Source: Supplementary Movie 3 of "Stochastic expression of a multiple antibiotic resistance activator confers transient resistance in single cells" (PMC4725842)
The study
The authors use time-lapse microscopy of genetically identical Escherichia coli to follow expression of MarA, an activator of multiple antibiotic resistance genes, in single cells, and the response of those cells to carbenicillin, an antibiotic that inhibits cell-wall synthesis.

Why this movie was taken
It follows cells in a microfluidic chamber while the drug is added and removed. The strain is MG1655 ΔfliC (non-motile) carrying the PmarA-cfp plasmid, a MarA-responsive promoter driving degradation-tagged CFP. Cyan shows CFP, the MarA reporter; red shows propidium iodide, used as a death marker. Both are overlaid on a greyscale image in a single panel. LB medium flows constantly. Carbenicillin (50 µg/ml) together with propidium iodide (10 µg/ml) is supplied from 30 to 120 min and again from 670 min to the end; a red on-screen label names the drug. The printed clock runs from 3 to 750 min over 84 frames, about 9 min apart. No scale is given.

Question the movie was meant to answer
How do individual cells look and behave before, during and after exposure to the antibiotic, and how do the responses to the two exposures compare?

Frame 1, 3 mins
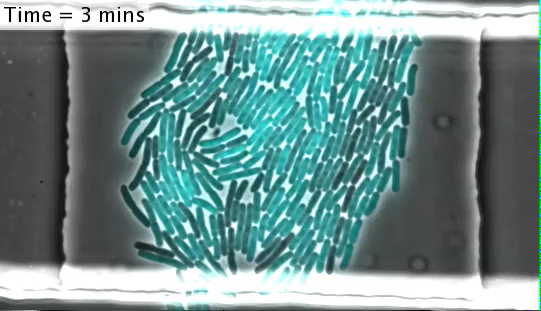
These E. coli are a growing microcolony, probably descended from a few founders, pressed into a single layer in a chamber fed by flowing LB. Each rod elongates by inserting new peptidoglycan into its side wall, then builds a septum and splits. Carbenicillin blocks the penicillin-binding proteins that crosslink this wall, so actively growing cells are the most vulnerable: in other work, β-lactam-treated cells filament, bulge and lyse. MarA activates efflux and other resistance genes, and also its own operon, which MarR represses; random fluctuations in this circuit can make identical cells differ. CFP from the marA promoter reports that activity, and its degradation tag lets the signal fall as well as rise. The experiment asks how such cells meet a first dose, recover, and meet a second.

At 3 min, before any drug, the cells look healthy: regular short rods with smooth outlines, many lying end to end like recently divided sisters, with no filaments or bulges. Promoter activity already varies, from bright cells to nearly dark ones, sometimes side by side. Neighbours often match, probably because sisters inherit similar protein levels. No propidium iodide signal appears, but the dye has not yet been supplied, so the rod shape is the better evidence of viability.

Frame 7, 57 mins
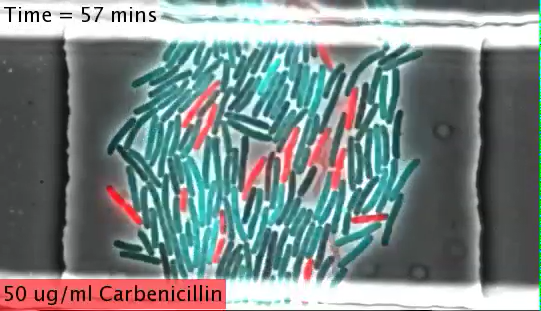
Carbenicillin has begun killing cells, but unevenly and with a delay. The first propidium iodide-positive cell appears at 39 min, a small cluster follows by 48 min, and more than a dozen cells are stained by 57 min, scattered among unstained neighbours. The lag fits how β-lactams work: a cell must keep growing and cutting its wall without proper crosslinking before the envelope fails and lets the dye reach its DNA. Many dead cells still look like rods, so membrane breach need not involve gross swelling. Diffuse stain around some probably marks leaked DNA. Most of the cluster stained at 48 min is gone by 57 min, probably lysed or carried off by the flow, and gaps are opening in the packed layer.

Survivors remain rod-shaped, some apparently longer, as expected if septation is impaired. MarA-promoter CFP has dimmed in most cells, with a few bright exceptions, so there is no colony-wide induction yet. Degradation and dilution could be outpacing synthesis. Whether CFP level predicts death is not clear here.

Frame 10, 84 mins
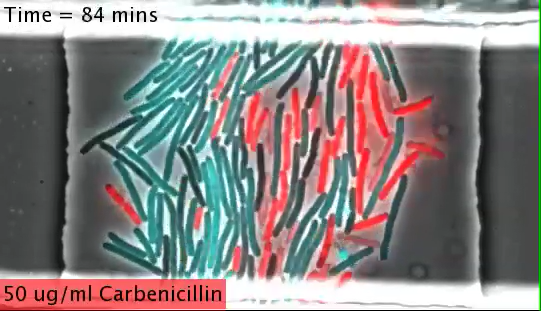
Killing is accelerating while the survivors keep growing without keeping up division. After 54 min of carbenicillin, propidium iodide-positive cells have roughly doubled and now crowd the centre and one flank of the colony, while most cells on the opposite flank exclude the dye. This regional pattern could reflect shared ancestry, local growth rate or local drug exposure; the movie cannot separate these.

Unstained rods are now clearly longer: a side-by-side pair near the centre lengthened visibly by 75 min, whereas the stained cell at the colony's edge hardly changed. Side-wall growth therefore continues while septation is probably impaired, since carbenicillin also hits the division synthase PBP3. Some dead cells have faded to pale ghosts in a propidium haze, consistent with contents leaking out.

MarA-promoter CFP is still not induced colony-wide. Many unstained cells in the dying region are very dim, through low promoter activity or early leakage of CFP, while the surviving flank retains moderate signal. That is suggestive, but it is confounded by position.

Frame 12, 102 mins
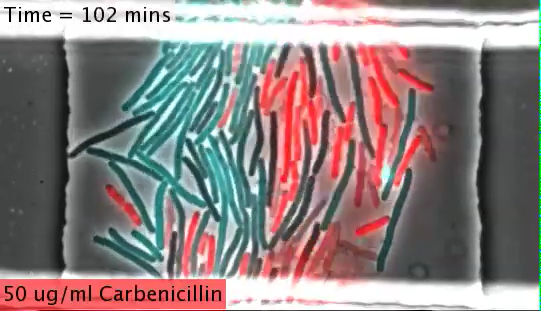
Carbenicillin is still killing cells, and death now reaches into the flank that had mostly been spared. By 93 min several cells at that flank's lower end take up propidium iodide, and more of their neighbours are stained by 102 min. In the centre, a long unstained filament stains along its whole length between 93 and 102 min, so a cell can keep its barrier while lengthening and then lose it within one nine-minute step. Near the opposite edge, dead cells fade to pale ghosts, probably as DNA and cytoplasm leak out.

Survivors keep elongating. Even the nearly CFP-dark rod at the outer edge and a dark rod in the dying centre lengthen without staining. That argues against my earlier suggestion of leakage for these cells; low promoter activity, with dilution by growth, is likelier. Dim cells can survive while some moderately CFP-positive cells die, so reporter level alone does not decide fate so far.

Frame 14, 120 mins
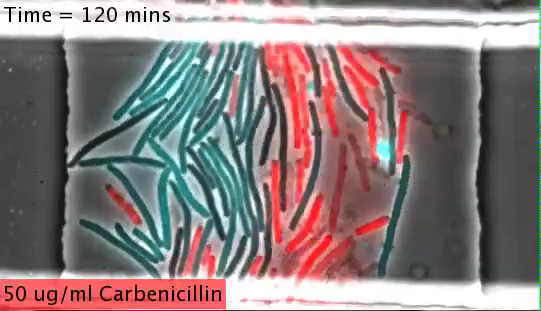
At the end of the first exposure, carbenicillin is still killing cells, but the spread of death has slowed in the surviving flank. That flank gains few if any new propidium iodide-positive cells by 120 min. In the dying region, a filament with moderate MarA-promoter signal loses its barrier between 102 and 111 min and stains only dully, perhaps because DNA and CFP had already begun leaking out. Ghosts there fade or disappear, opening a gap in the centre.

Survivors still add side wall: the nearly CFP-dark rod at the outer edge, a rod below it and an isolated rod on the opposite side all lengthen without staining. Long dim rods also persist among the dead, further evidence that low promoter activity does not ensure death. CFP shows no colony-wide rise. The very bright CFP-channel spot growing beside dead cells is not rod-shaped, so it is probably aggregate or debris rather than an induced cell. Regrowth after drug removal will test which unstained cells are truly viable.

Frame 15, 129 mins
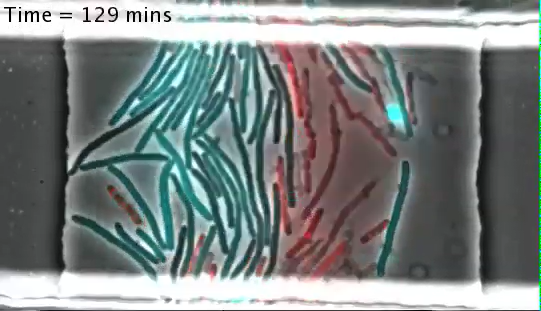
Carbenicillin and propidium iodide have just been withdrawn, but damage from the first exposure still kills. A long filament in the dying centre, unstained at 120 min with a small bump on its side, is dull propidium-positive along its length by 129 min. The bump was probably a weak spot in its wall, and the filament probably took up residual dye. Wall damage can evidently outlast the drug supply.

Previously bright dead cells have dimmed sharply together, even on the surviving flank. This probably reflects dye washing off DNA, plus leakage of DNA itself, rather than repair. From here, absence of stain no longer proves viability; growth becomes the better test.

By that measure, a dark filament bordering the dead zone passes, having lengthened slightly. Survivors remain filamentous, with no clear resumption of division. MarA-promoter CFP in the surviving flank is essentially unchanged since 120 min, including in the dim cells near the outer edge, so removing the drug brings no immediate change in promoter activity.

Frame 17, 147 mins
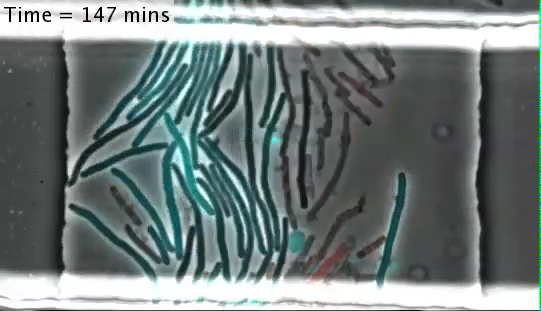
Late killing continues after drug withdrawal, while the better-preserved flank keeps growing. At the edge of the dying region, two long filaments that still held CFP at 129 min are replaced by dull, CFP-negative rods by 138 min. They probably leaked their contents, although displacement by flow makes identity uncertain. A filament bordering the dead zone loses its remaining CFP by 147 min without lengthening. It is probably the one I judged viable at 129 min, so that brief growth did not prove lasting survival. Propidium iodide has mostly washed away and can no longer report these deaths.

A round, CFP-positive body appears among the dead cells at 138 min and enlarges by 147 min, possibly a bleb or wall-deficient spheroplast.

On the surviving flank, the dark outer-edge filament and one farther down lengthen, but division has not clearly resumed. MarA-promoter CFP there falls by about a quarter between 129 and 147 min. Survivors are therefore not inducing the promoter as the drug leaves; degradation of the tagged reporter and dilution by growth probably outpace synthesis, and less glow from neighbours may add to the drop. The very bright spot vanishes, consistent with loose debris.

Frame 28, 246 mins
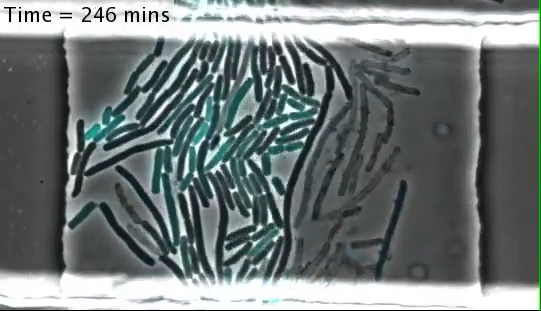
The survivors have resumed division, so this lineage has recovered. With carbenicillin gone, newly made PBPs, including PBP3, can probably build septa again. Isolated splits by 165 min become widespread between about 183 and 228 min, as filaments break into short rods. One filament near the outer edge cuts off a short piece from one end between 183 and 192 min, leaving a longer remainder, so septa need not form at midcell. Their growing progeny push the dead cells aside.

Recovery is uneven. A long filament bordering the dead zone stays undivided, while its neighbour turns pale between 210 and 228 min, probably lysing about 90 min after drug removal. The isolated rod on the opposite side neither lengthens nor divides and loses CFP, so its earlier elongation did not predict recovery.

MarA-promoter CFP keeps falling in most cells to a low at about 200–220 min, then starts to rise in patches of newly divided central cells, probably related, while others stay dark. Cell-to-cell variation has thus returned without drug, which fits fluctuating promoter activity, though delayed stress effects remain possible.

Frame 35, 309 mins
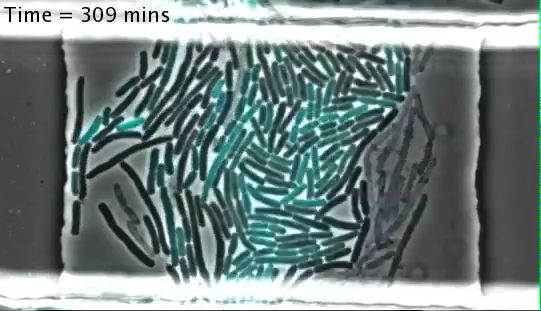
The recovered survivors are now refilling the chamber. Their short progeny repeatedly elongate and divide, and the pressure of that growth drives the colony front into the dead zone, packing the ghosts together.

The long filament bordering the dead zone has also recovered. It stays continuous through 264 min, separates near a bend by 273 min and yields several shorter rods by 291–309 min, so its division was delayed rather than lost. Bending by expanding neighbours may have helped separate it, but septation is the likelier cause. Recovery is still not universal: a rod near the outer edge shows no clear growth, and the isolated rod across the dead zone loses its remaining CFP.

MarA-promoter CFP climbs steadily in the growing central population, roughly doubling between 246 and 309 min, while the outer flank stays low; dark relatives and a few very bright cells persist. The climb began about 100 min after drug withdrawal and accompanies resumed division, so it probably reflects recovering growth, inherited expression states and fluctuating promoter activity rather than direct induction by carbenicillin. Glow between increasingly packed cells exaggerates it.

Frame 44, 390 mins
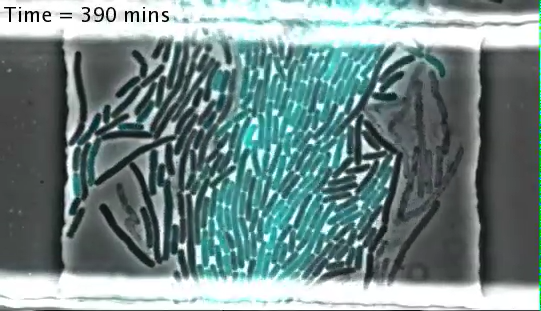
The recovered population now grows at two speeds. The central cells keep elongating and dividing, and between about 336 and 381 min they turn from a jumble of orientations into near-parallel files of short rods. Crowded growth probably aligns them along the chamber's open axis, pushing excess cells out at the ends and compressing the ghosts sideways. The outer flank changes far less: several dark rods barely lengthen or move, although one at the edge elongates without clearly dividing. My "refilling the chamber" was therefore too broad, since gaps remain among these slow cells, perhaps from lasting damage.

MarA-promoter CFP becomes more uniform across the central population by 381–390 min, while the slow flank and some cells beside the ghosts stay dim. Shared ancestry probably contributes, though glow between packed cells inflates the apparent rise. Two bright flank cells dim, showing that high expression is not permanent. Low CFP accompanies slow growth here, but the movie cannot show which, if either, causes the other.

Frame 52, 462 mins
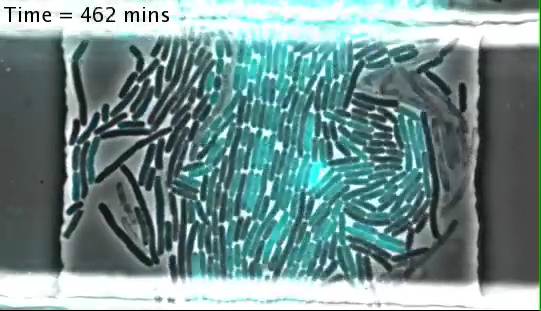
The recovered population keeps growing and dividing, and its pressure bends and packs the ghosts against the far wall. The clearest new growth is in a dim cluster beside the ghosts: about eight low-CFP rods at 390 min become a packed patch roughly twice that size by 426–462 min, while their files buckle and reorient. Low MarA-promoter activity is therefore compatible with rapid division, weakening the link I suggested between low CFP and slow growth. The thick dark rods bordering them are pushed along but barely lengthen, so dim cells include both growing and nearly arrested ones, the latter perhaps damaged.

CFP in the central files becomes less uniform, with dim cells now among bright ones. One very bright patch is carried toward the open end and is gone by 453 min, while another cell brightens strongly between about 435 and 462 min, consistent with a drug-free burst of promoter activity. The outer flank remains slow, although its edge filament separates off a short end piece.

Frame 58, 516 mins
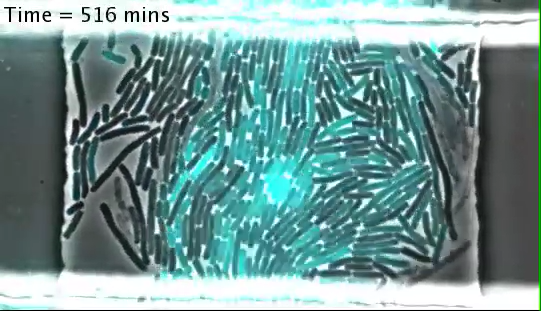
The recovered population keeps growing into a confined space, and the central files can no longer stay parallel. Between about 489 and 516 min they buckle and swirl, probably because cells elongate faster than excess cells leave through the open ends. The dim cluster beside the ghosts spreads and loosens as its cells multiply, and living rods push farther into the dead zone, squeezing the ghosts against the far wall. A long dark filament there is displaced but does not clearly divide. The outer flank barely changes.

The very bright cell of 462 min becomes a larger bright patch that persists for 54 min. "Burst" was therefore too brief a description: this is probably a small lineage inheriting high MarA-promoter activity or reporter dosage, although glow hides its individual cells. Other rods brighten separately, including some toward the slow flank between 498 and 516 min. A dark file nearby also lengthens and buckles, so high and low expression coexist among growing cells without drug.

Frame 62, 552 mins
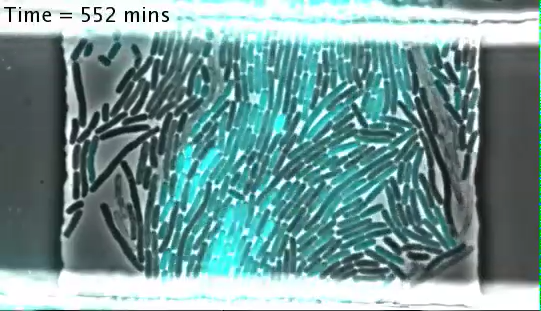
The recovered population keeps growing, and the swirl of 516 min resolves into a directed flow: cells between the centre and the ghosts straighten into oblique, curving files that sweep toward the open ends, where the excess probably leaves. The highly MarA-active patch rides this flow, stretching from a compact glow until separate bright rods can be made out by 543 min, and reaching the lower opening by 552 min. Several adjacent bright rods support the lineage idea, although spillover may exaggerate their neighbours' signal. Outflow can therefore change the colony's expression mix without any change in promoter activity.

Elsewhere, one short rod stands out as very bright among moderate cells at 543 and 552 min, while the bright group nearer the slow flank persists. High expression thus continues to arise or endure without drug.

Living rods also increase along the far wall, squeezing the ghosts from both sides into a narrow band. The slow flank hardly changes, but its open corner is being settled by a newcomer: a CFP-positive cell, which probably came in through the upper opening shortly before 516 min, separates into short rods that dim by 552 min.

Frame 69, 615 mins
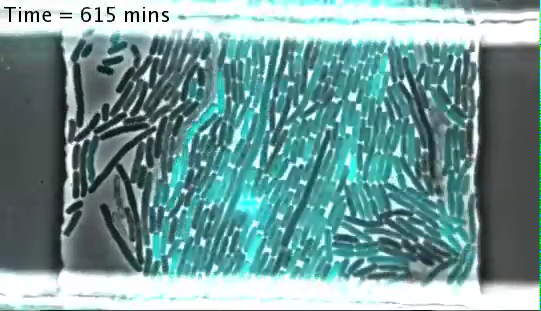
The recovered population is now a crowded, dividing monolayer that flows as it grows. Its oblique, swirling files straighten into near-parallel files between about 570 and 606 min, probably because cells pushing toward the open ends align their neighbours. The highly MarA-active patch is gone from the lower opening by 561 min, most likely carried out. The bright group beside the slow flank narrows into files along that boundary, so sorting by flow still reshapes the expression mix. Moderate CFP spreads across more of the centre and far side, while a fan of dim rods persists near the ghosts.

The isolated very bright rod stays bright as it drifts downward, then becomes a bent, elongated shape at 606 min and a rod lying crosswise to its neighbours at 615 min. Probably it lengthened or divided and buckled in the crowd, keeping its high promoter activity; glow hides its septa, so an aggregate is not excluded. Nearby, one rod lengthens into a dark, undivided filament among short neighbours, showing that septation can fail or lag long after drug removal. Living cells have displaced most ghosts, while the slow flank barely changes.

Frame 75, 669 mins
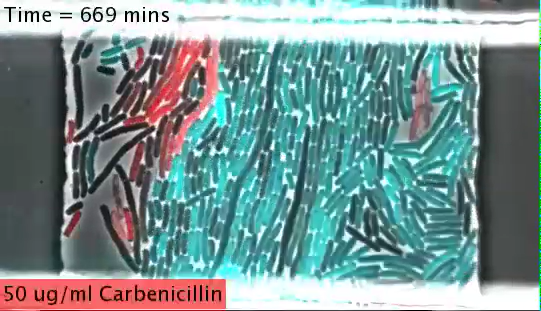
The second exposure is just beginning, and its first visible effect is to reveal earlier damage rather than new killing. Propidium iodide faintly marks a few slow-flank rods by 660 min, so dye is already arriving. By 669 min it floods part of that flank, including a hazy strip along its inner boundary, and the old ghosts near the far wall. During the first exposure no cell stained until 39 min, so these cells had probably lost their barriers beforehand; the haze may be dye bound to released DNA. My "slow" flank was therefore partly dead. Its unstained dark rods may be intact, DNA-depleted or not yet reached by dye.

The growing population shows no convincing staining or shape response yet. Before the drug it kept dividing: a very MarA-active rod elongates, separates into two similarly bright rods by about 642–651 min, supporting inheritance, and is then pushed out. In the open corner, two rods that had dimmed regain CFP from about 642 min, also before the drug. The long dark filament in the centre remains undivided. Moderate CFP is widespread, but it preceded this dose.

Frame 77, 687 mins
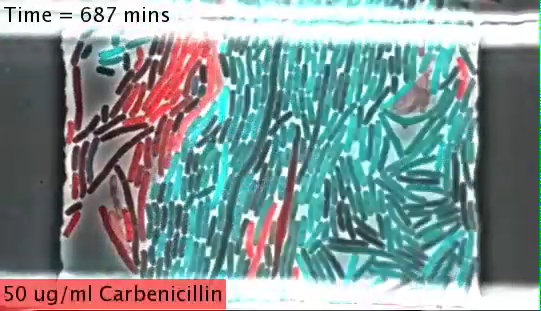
Carbenicillin's second dose now appears to be killing cells in the growing population, starting near the lower opening. The long undivided central filament takes up propidium iodide first, dully and along its middle at 678 min, then more strongly and over more of its length by 687 min, while its inner tip stays dark. Gradual, uneven entry suggests a slow leak or sparse DNA. It may already have been fragile, with a large wall to maintain and failed septation. Several neighbours then stain brightly by 687 min, as does a cell near the far wall. The delay, roughly 10–20 min, resembles the first exposure, so these earliest deaths show no obvious gain in tolerance.

Most cells exclude the dye, including another long filament and the low-CFP cluster, so neither length nor low MarA-promoter activity suffices for early death. CFP does not rise colony-wide. The exception is the pair of rods in the open corner, which brighten strongly between 669 and 687 min and stay unstained; because their rise began before the drug, induction by carbenicillin is not shown. On the slow flank, more dark rods stain, including the edge filament, so some unstained rods at 669 min were probably only slow to admit dye, although fresh killing is possible.

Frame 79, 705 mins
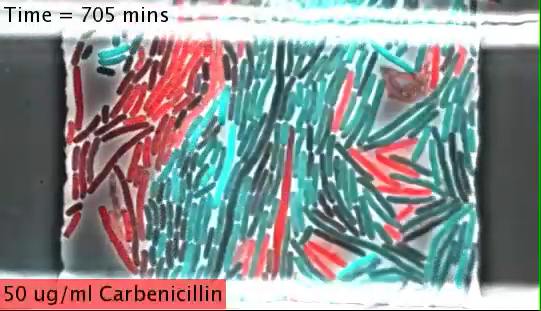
Carbenicillin's second-dose killing is spreading from the lower opening through the far half of the growing population, about 35 min after the drug arrived. A few separate rods admit propidium iodide by 696 min. By 705 min a cluster of moderately CFP-positive rods in the far-side fan has stained, as have a pair near the lower opening and others higher up. Such near-synchronous loss among neighbours could reflect shared ancestry, growth rate or leaked contents. The first filament now stains strongly almost to its tip, fitting progressive dye entry.

Many unstained far-side rods lengthen, so side-wall synthesis continues while division probably stalls, as before. The low-CFP cluster still excludes dye while brighter neighbours die, again arguing against promoter activity alone deciding early fate. MarA-promoter CFP dims across much of the centre rather than rising, resembling the first exposure. Central files beside the slow flank remain largely unstained, so vulnerability is again regional.

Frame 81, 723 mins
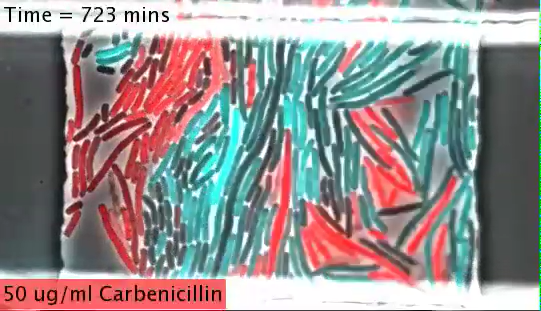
Carbenicillin's killing is accelerating in the lower, far part of the growing population, about 50 min into this dose. Between 705 and 714 min, the long low-CFP filament above the stained pair at the lower opening admits propidium iodide, and by 723 min it stains along nearly its whole length. A shorter rod near the far wall also stains by 714 min, followed by a long oblique one by 723 min. A low MarA-promoter signal therefore does not prevent death, and the dim cells' earlier dye exclusion was, for some, only a delay.

Unstained filaments around the dead cells keep lengthening and shift the corpses, so envelope growth still continues without normal septation. By contrast, the short rods beside the slow flank barely elongate and mostly exclude dye. Slow growth may protect them, as known for β-lactams, though local exposure could differ. The very MarA-active rod there also remains unstained, but its position confounds any protective role. No colony-wide CFP induction appears.

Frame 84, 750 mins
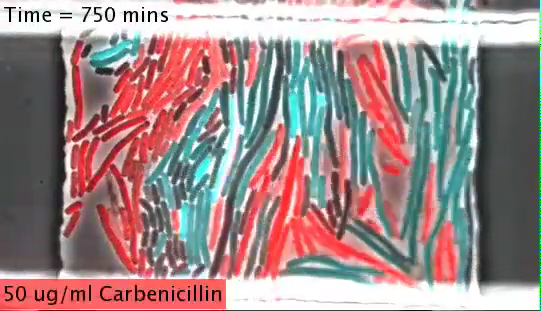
Carbenicillin is still killing as the movie ends, 80 min into the second dose, and death now reaches the files beside the slow flank. The very MarA-active rod there stays bright through 741 min, then turns pale by 750 min. It has probably lysed and released its CFP, so high promoter activity did not ensure its survival. Several shorter rods nearby stain, and many more fade to a dull grey, making their apparent protection partly a delay. In the centre, rods beside the first dead filament stain increasingly from about 723 min, and some become pale ghosts, suggesting rapid loss of contents. The slow flank is now stained almost throughout.

Many far-side filaments still exclude propidium iodide, lengthen and straighten, pushing dead cells toward the upper opening; side-wall growth thus outlasts normal division. The CFP-positive rods in the open corner also lengthen unstained beside dead neighbours. A few central rods and a compact body near the slow flank brighten, but CFP does not rise colony-wide.

Stained cells make up about half of the growing population's area, much as after 80 min of the first dose. Both exposures show delayed, patchy killing among elongating survivors, with no clear population-wide tolerance gained. Without a second drug-free period, these survivors' capacity to recover remains untested.

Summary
*E. coli* grow by inserting and crosslinking new wall, then build septa to divide. Carbenicillin blocks the crosslinking enzymes, while MarA can activate resistance genes. At 3 min the cells were short, smooth rods with varied MarA-promoter CFP. In the first dose (30–120 min), the first propidium iodide-positive cell appeared at 39 min; killing then spread regionally while survivors lengthened, probably because septation was blocked. Late deaths continued after withdrawal. Filaments broke into short, dividing rods mainly between 183 and 228 min. One group of descendants refilled the centre, pushing ghosts aside and sending excess cells toward the open ends, while the outer flank stalled. CFP fell during the dose and for about 90 min after it, then climbed for hours in the growing cells but not in the flank, with bright patches and dark files both growing. When dye returned at 660–669 min, part of that stalled flank stained at once and most of the rest within about half an hour. The second dose then stained growing-population cells from 678 min and again produced filaments; many still excluded dye at 750 min. Neither dose produced colony-wide CFP induction. Two corner rods did brighten, but from about 642 min, before the drug, and were still unstained at the end.

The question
The movie answers this partly. Before drug, cells are short rods with varied reporter levels (3 min); during drug, some die while others elongate (57–120 min); afterward, some die late, some divide and some stall (129–390 min). The second dose repeats the delay, patchy killing and filamentation (678–750 min). After about 80 min of drug, stained cells cover about half of the cell area in the first dose and about half of the growing population's in the second, so surviving the first gave descendants no obvious population-wide tolerance. The comparison is limited: the second population is denser and already contained damaged cells, washed-out cells are not counted, and the movie ends without another recovery. MarA's role is unresolved. Dim cells survived and bright ones died, but no lineage-by-lineage statistics are available, so a modest protective effect remains possible.

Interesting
First, dividing is not the same as recovering. Outer-flank filaments divided, then many progeny stalled, stayed low in CFP and stained as soon as dye returned or soon after (660–696 min). This could mean lasting envelope damage or local starvation; I am moderately sure of delayed death. Continuous propidium iodide with lineage tracking, plus an untreated chamber, would test it.

Second, long filaments appeared among short dividing neighbours without drug (615–669 min), and one was the first growing-population cell to stain. Persistent division failure, perhaps from an SOS response or a mutation, might sensitise cells. The filaments are clear, the cause is a guess, and another filament initially survived. FtsZ and SOS reporters could distinguish causes.

Third, in the second dose short rods beside the stalled flank barely elongated and stained later than many far-side cells. Slow growth may delay killing, as β-lactam lysis rate scales with growth rate in other work (PMC10333910), but drug access could differ; my confidence is low to moderate. Growth rate measured before dosing, with a tracer dye for drug delivery, would separate these.

